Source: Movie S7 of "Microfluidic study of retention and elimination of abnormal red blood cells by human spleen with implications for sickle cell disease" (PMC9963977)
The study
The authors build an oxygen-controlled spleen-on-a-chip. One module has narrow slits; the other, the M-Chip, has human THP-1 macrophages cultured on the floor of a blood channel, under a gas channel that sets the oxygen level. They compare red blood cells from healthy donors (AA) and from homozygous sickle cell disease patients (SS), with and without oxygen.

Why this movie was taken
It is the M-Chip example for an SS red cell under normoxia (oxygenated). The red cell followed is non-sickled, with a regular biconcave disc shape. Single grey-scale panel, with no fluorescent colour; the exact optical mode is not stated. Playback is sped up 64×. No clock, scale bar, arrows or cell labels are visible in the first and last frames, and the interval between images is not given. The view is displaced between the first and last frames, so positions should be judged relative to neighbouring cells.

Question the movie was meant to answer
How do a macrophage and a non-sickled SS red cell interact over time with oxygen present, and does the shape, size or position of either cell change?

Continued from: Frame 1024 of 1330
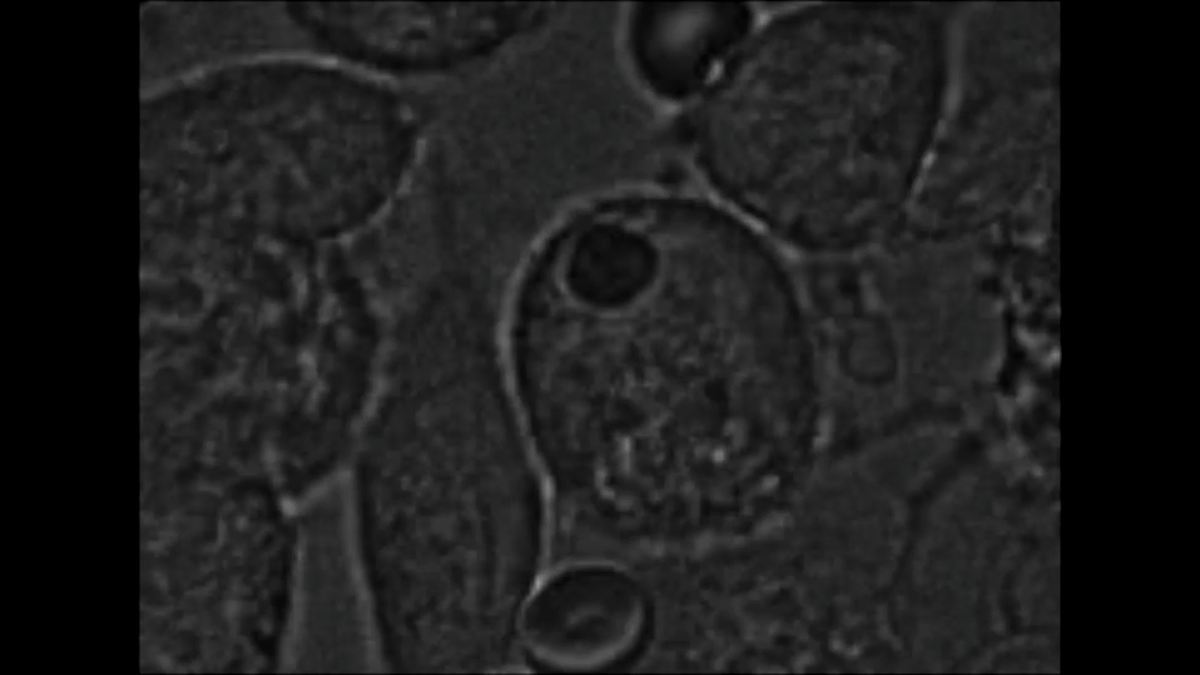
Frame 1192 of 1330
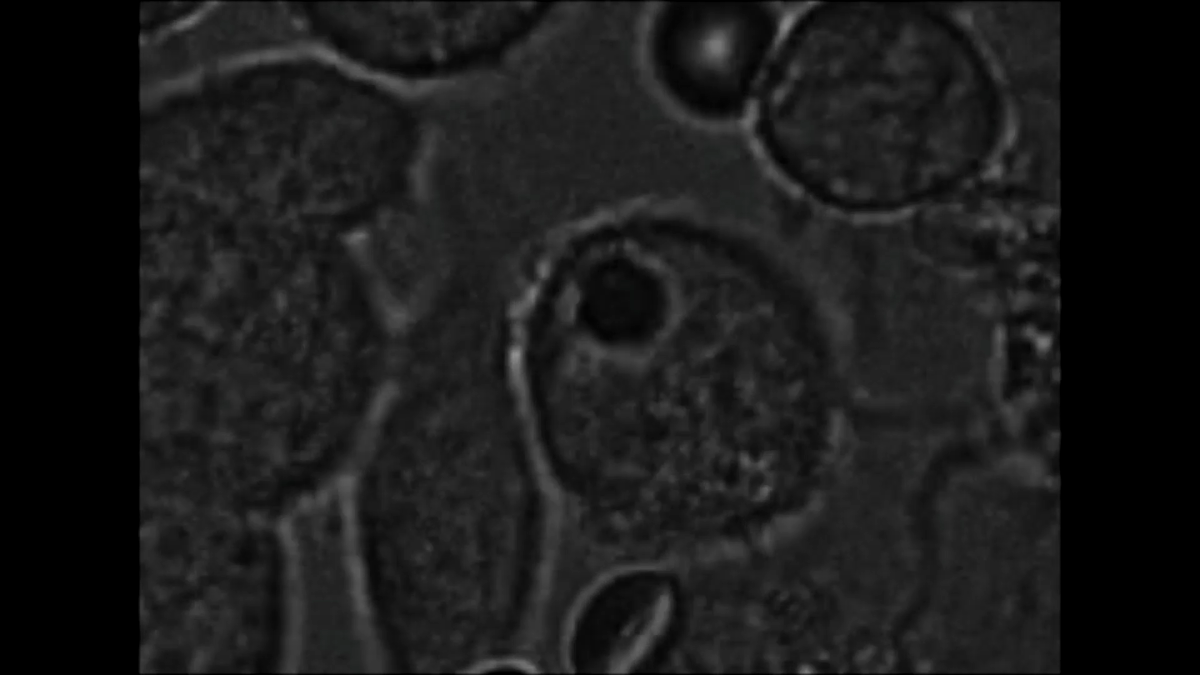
The second macrophage releases the central macrophage's shoulder and rounds up, yet keeps its red cell at its surface without eating it. Its shared border opens early; a pointed lower end persists, then draws in late to leave a nearly circular cell. This probably reflects loosened attachments and cortical actomyosin tension. The red cell loses its taper and regains a smooth, round outline, so any pull has relaxed, further weakening my comparison with the first capture.

The central macrophage retains its dark cargo, which passes through angular shapes and becomes round again at nearly the same size. Lasting haemoglobin loss is still not apparent. From mid-interval, ruffles and small folds develop on the flank nearest the cargo, probably from renewed actin activity. They could take up fluid or recycle membrane, but neither is visible.

The lower red cell leaves the adjoining cell's border and tilts nearly edge-on, again indicating weak, reversible attachment.

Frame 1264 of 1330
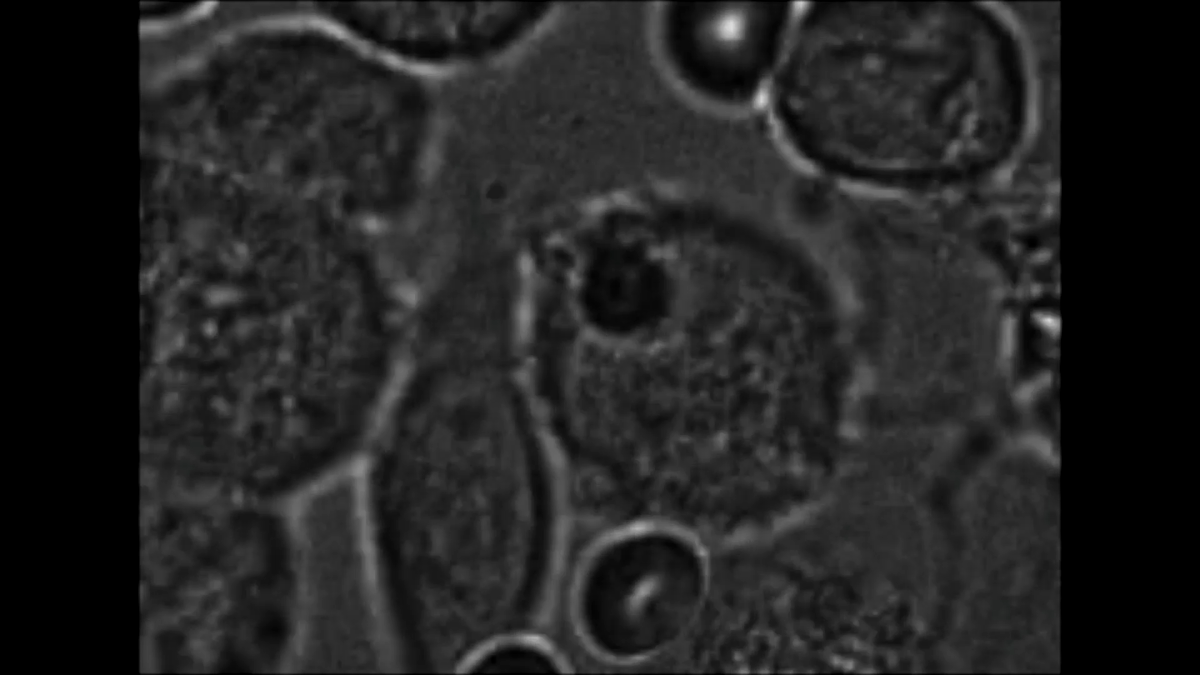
The central macrophage keeps its red cell inside and remodels the cytoplasm and margin around it, still without clear digestion. The cargo stays dark and close to its earlier size, but from mid-interval its pale surround breaks into specks and its edge becomes less even. Small, ring-like bodies appear between it and the nearby flank, whose smooth curve turns into a ruffled corner. These could be vesicles near the phagosome, perhaps formed by membrane uptake at the ruffles, or folds lying above it; fusion with the phagosome is not visible. A late focus or contrast shift may exaggerate the texture, so the roughened edge is not proof of breakdown.

The lower red cell stays tilted at first, then swings face-on and comes back against the central macrophage's lower margin, round, dimpled and uneaten. The second macrophage broadens slightly and becomes less circular, probably through renewed cortical remodelling, while its red cell remains outside. Repeated or lasting contact therefore still has not led to a second uptake.

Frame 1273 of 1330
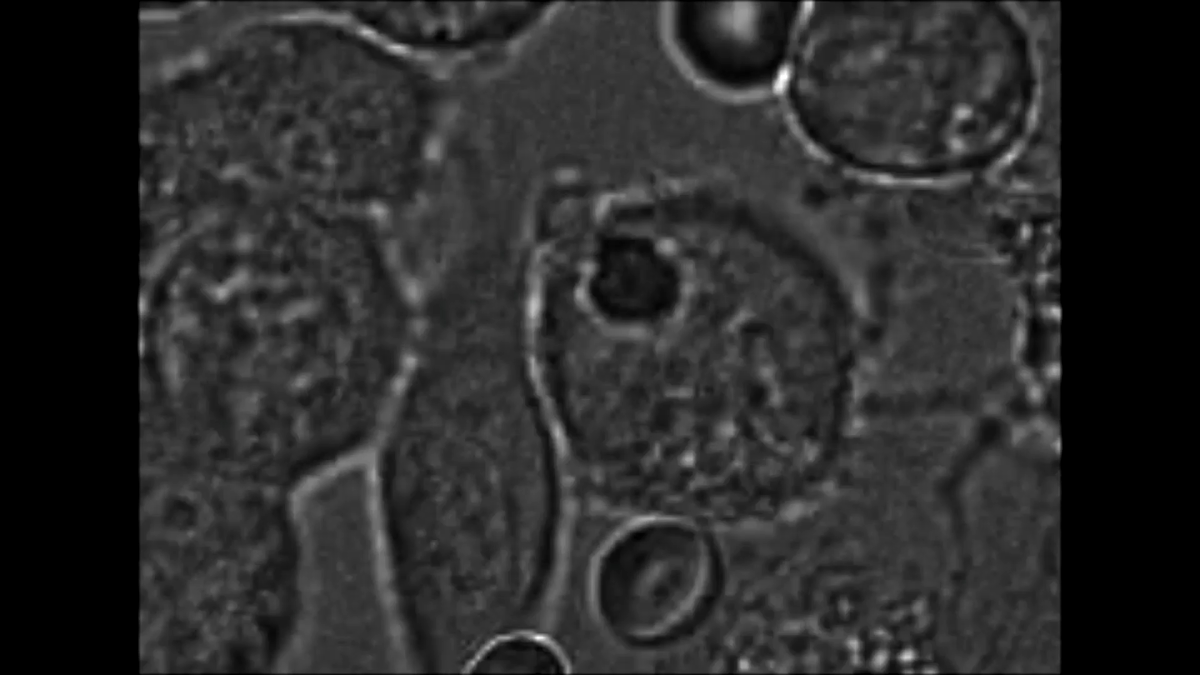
The central macrophage keeps its swallowed red cell while the thin margin beside it appears to push out slightly, without visible digestion. The ruffled corner next to the cargo lengthens into a small, squared flap, most clearly in the second half, probably a sheet of actin-driven membrane. The ring-like bodies there become harder to separate, so some may have been folds of this margin rather than vesicles.

The cargo remains dark and nearly unchanged in size, with a slightly angular outline. Its pale surround becomes more continuous and its edge crisper again. Because fine detail sharpens in neighbouring cells too, focus probably explains much of this, and the roughening noted earlier now looks even less like breakdown.

The lower red cell shows a broader, off-centre dimple against the macrophage's lower margin, consistent with a small tilt, though focus may contribute. The second macrophage still touches its red cell without engulfing it.

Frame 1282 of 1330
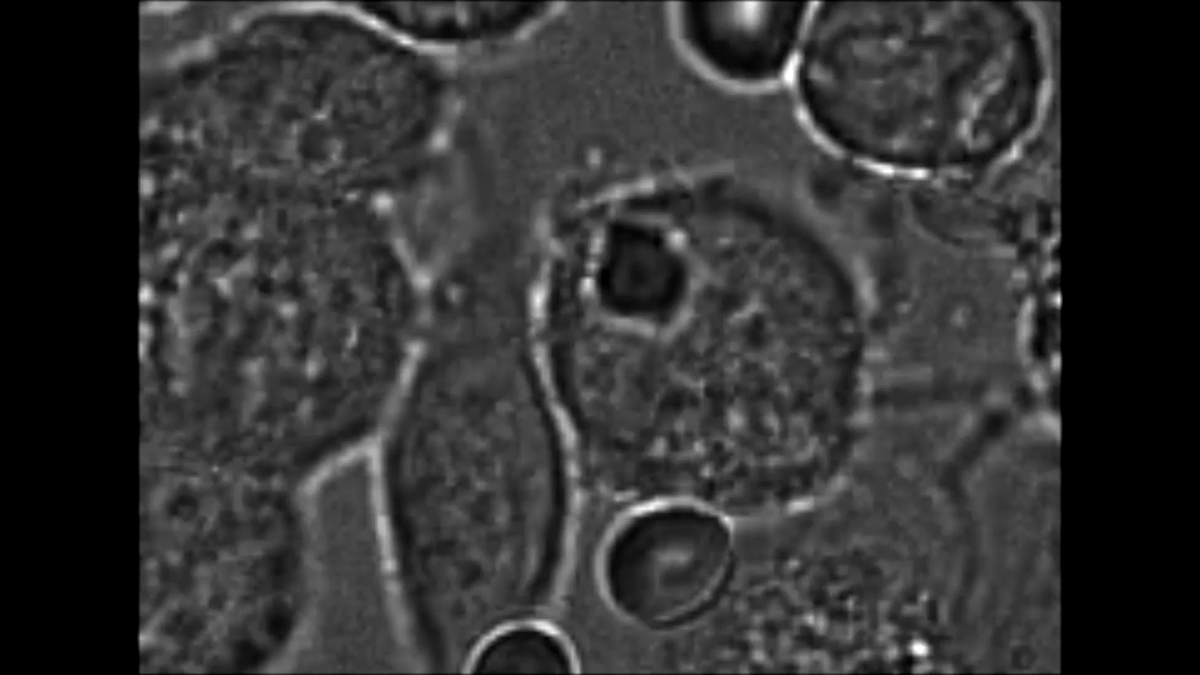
The central macrophage draws back or folds down the small flap beside its cargo, so that protrusion was a brief ruffle rather than the start of sustained spreading. The squared corner is lost early, leaving a slanted margin close to the swallowed cell. Actin sheets that fail to attach commonly fold back this way in other macrophages, and that is probably the case here.

The cargo becomes more angular, with a straighter side toward the flank, while remaining dark and about the same size. A row of bright specks persists along that side; these could be vesicles crowded against the phagosome or folds of the overlying margin. The shape suggests squeezing by surrounding cytoplasm or cortex, without visible haemoglobin loss.

The lower red cell pivots, its oval outline changing orientation as it stays against the macrophage, dimpled and uneaten. Inside the second macrophage, bright spots give way to an elongated, loop-like structure on the side away from its red cell, perhaps a vacuole or surface fold, not uptake.

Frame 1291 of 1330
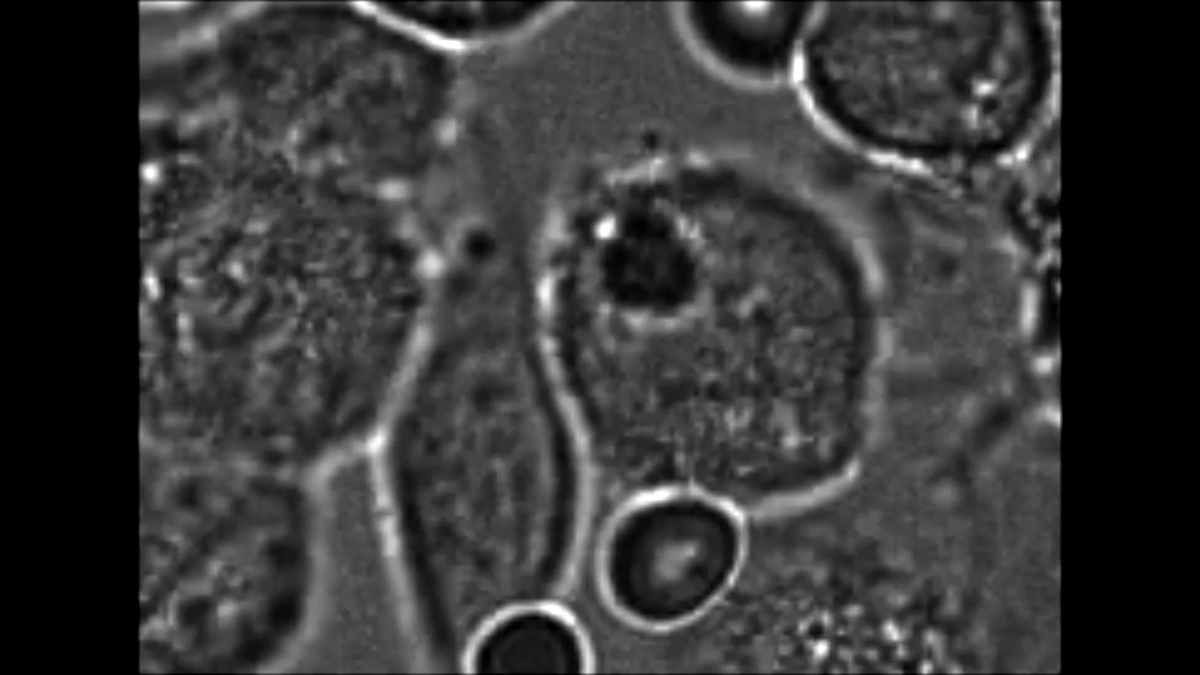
The central macrophage still holds its swallowed red cell, and little in the biology has visibly changed. Before a late focus shift, the cargo goes from squarish to slightly more rounded at about the same size and darkness, and the specks on its flank side merge into a more continuous pale surround. This fits a soft, haemoglobin-rich body being jostled by nearby cytoplasm rather than broken down. The ragged cargo edge at the end arrives as borders thicken throughout the field, so it does not show digestion; this further weakens the similar roughening I noted around frame 1264.

The slanted margin above the cargo persists without extending again, supporting a spent ruffle. Inside the second macrophage, the loop narrows into a bright streak before the focus changes, suggesting a collapsing fold or vacuole; its red cell remains outside.

The lower red cell stays against the central macrophage, oval and uneaten. Its clearer dimple and more even rim may be partly optical, so a new tilt is uncertain.

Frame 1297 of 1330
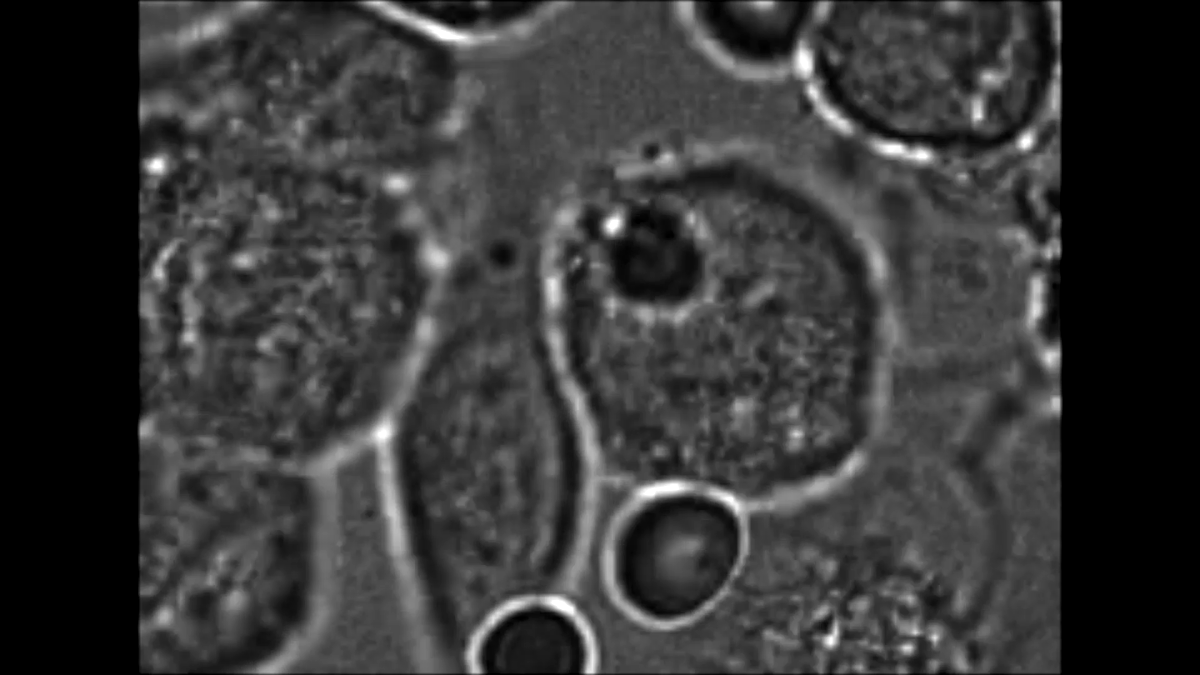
The central macrophage keeps its swallowed red cell essentially unchanged, so this short interval shows storage rather than visible breakdown. The cargo's ragged edge smooths into a rounder outline at about the same size, and because the change follows the focus shift, it confirms that the raggedness was not digestion. A faintly lighter centre may also be optical; the body stays dark overall, consistent with retained haemoglobin. The pale surround looks nearly complete for a moment, then patchy again, which does not establish a change in the phagosome.

Above the cargo, the thin margin lies as a flattened strip without advancing, so the ruffle remains spent.

In the second macrophage, the bright spots line up again as a longer streak, so my suggestion of a collapsing vacuole is weakened; a persistent surface fold seems likelier. Its red cell stays outside. The lower red cell remains oval, dimpled and uneaten against the central macrophage.

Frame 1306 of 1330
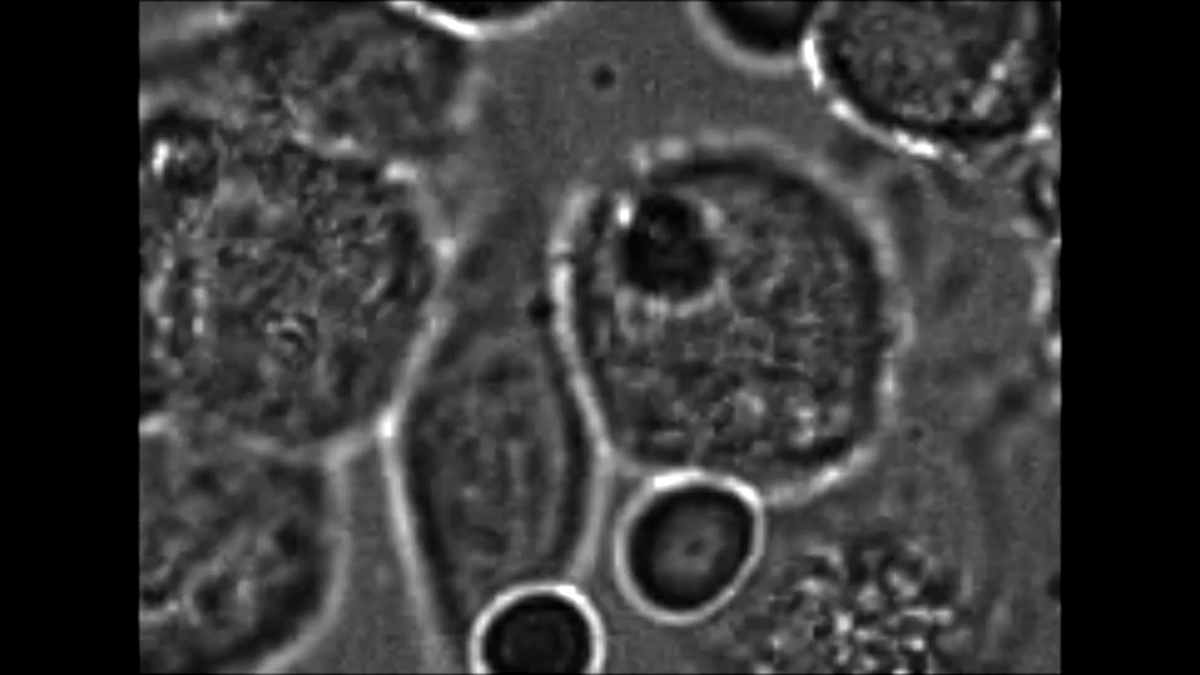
The central macrophage goes on storing its swallowed red cell, with no visible digestion or new uptake. The cargo looks more angular partway through, with a crisper pale surround, then rounder again. It stays dark and about the same size, consistent with retained haemoglobin. These swings accompany thinner borders and sharper granules across the field, so focus explains most of them, and they do not show the phagosome changing.

The same focus shift is useful for the lower red cell. It briefly looks pale, with one rim bright and the opposite rim doubled, then regains its even outline and central dimple. Its two sides therefore probably lie at different heights, as expected of a disc leaning against the macrophage. Lysis would not reverse this way, and no membrane cup appears.

The margin above the cargo does not advance, supporting a spent ruffle. The second macrophage keeps its streak, favouring a persistent fold, and its red cell remains outside.

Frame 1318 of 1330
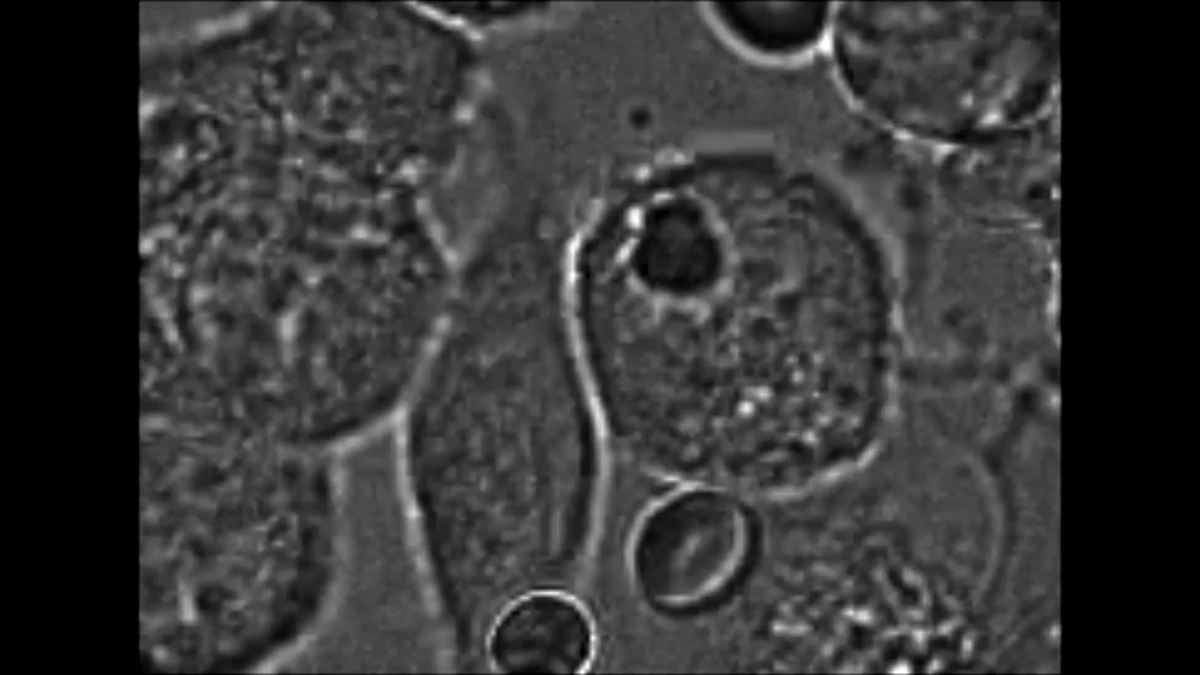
The central macrophage goes on storing its swallowed red cell, while the lower red cell appears to lean more steeply against it without being captured. When focus is similar to the start of the interval, the lower cell's rim on the side away from the macrophage has faded while the rim toward it stays bright, so focus alone does not explain the asymmetry. One side has probably lifted or dropped, as expected of a disc held loosely at one edge. Its brighter dimple and, at the end, doubled far rim depend partly on focus. The cell keeps its smooth oval outline and no membrane cup surrounds it, so neither sickling nor uptake is evident.

The cargo becomes slightly tapered but remains dark and about the same size, again without visible haemoglobin loss. The bright specks along its flank side persist through the focus changes, favouring real vesicles or membrane folds there, though not fusion with the phagosome. The second macrophage still touches its red cell without engulfing it.

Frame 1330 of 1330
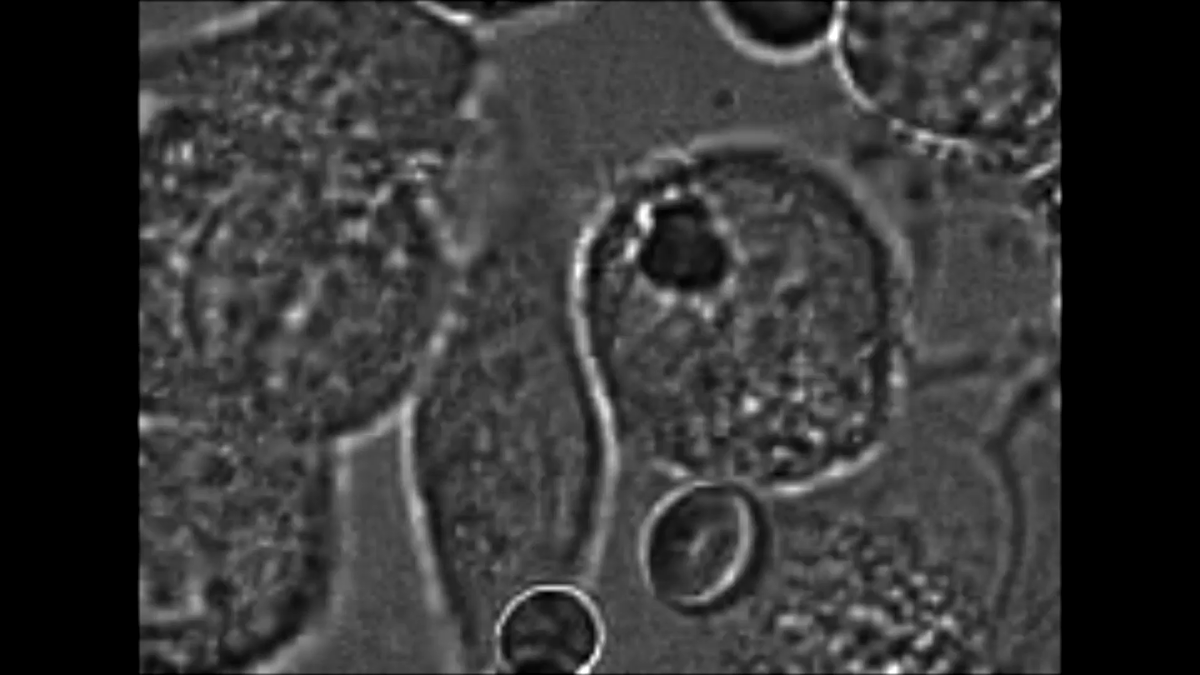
The central macrophage ends the movie still storing its swallowed red cell, so uptake has occurred without visible digestion. The cargo stays dark and about the same size; its notched outline midway partly reverses as focus shifts back, so it does not show fragmentation. Bright specks persist on its flank side, while the overlying margin settles into a smoother curve, consistent with a relaxed cortex and a spent ruffle.

The lower red cell gradually pivots, its long axis becoming more upright while it rests against the macrophage, again suggesting a loose, edge-held attachment. At the lower tip of the adjoining spread cell, a round, dimple-less dark body about as wide as the cargo is now almost wholly in view. It may be the cell that crumpled there earlier, rounded after losing membrane, but it was mostly out of view in between, so this is a guess. Late on, the process-bearing neighbour's curved margin gives way to a straighter, darker strand, probably through retraction or folding.

The second macrophage's red cell also remains outside. Thus a regular disc shape under oxygen does not prevent capture, but contact alone does not ensure it; the molecular cue that selected the eaten cell remains unknown.

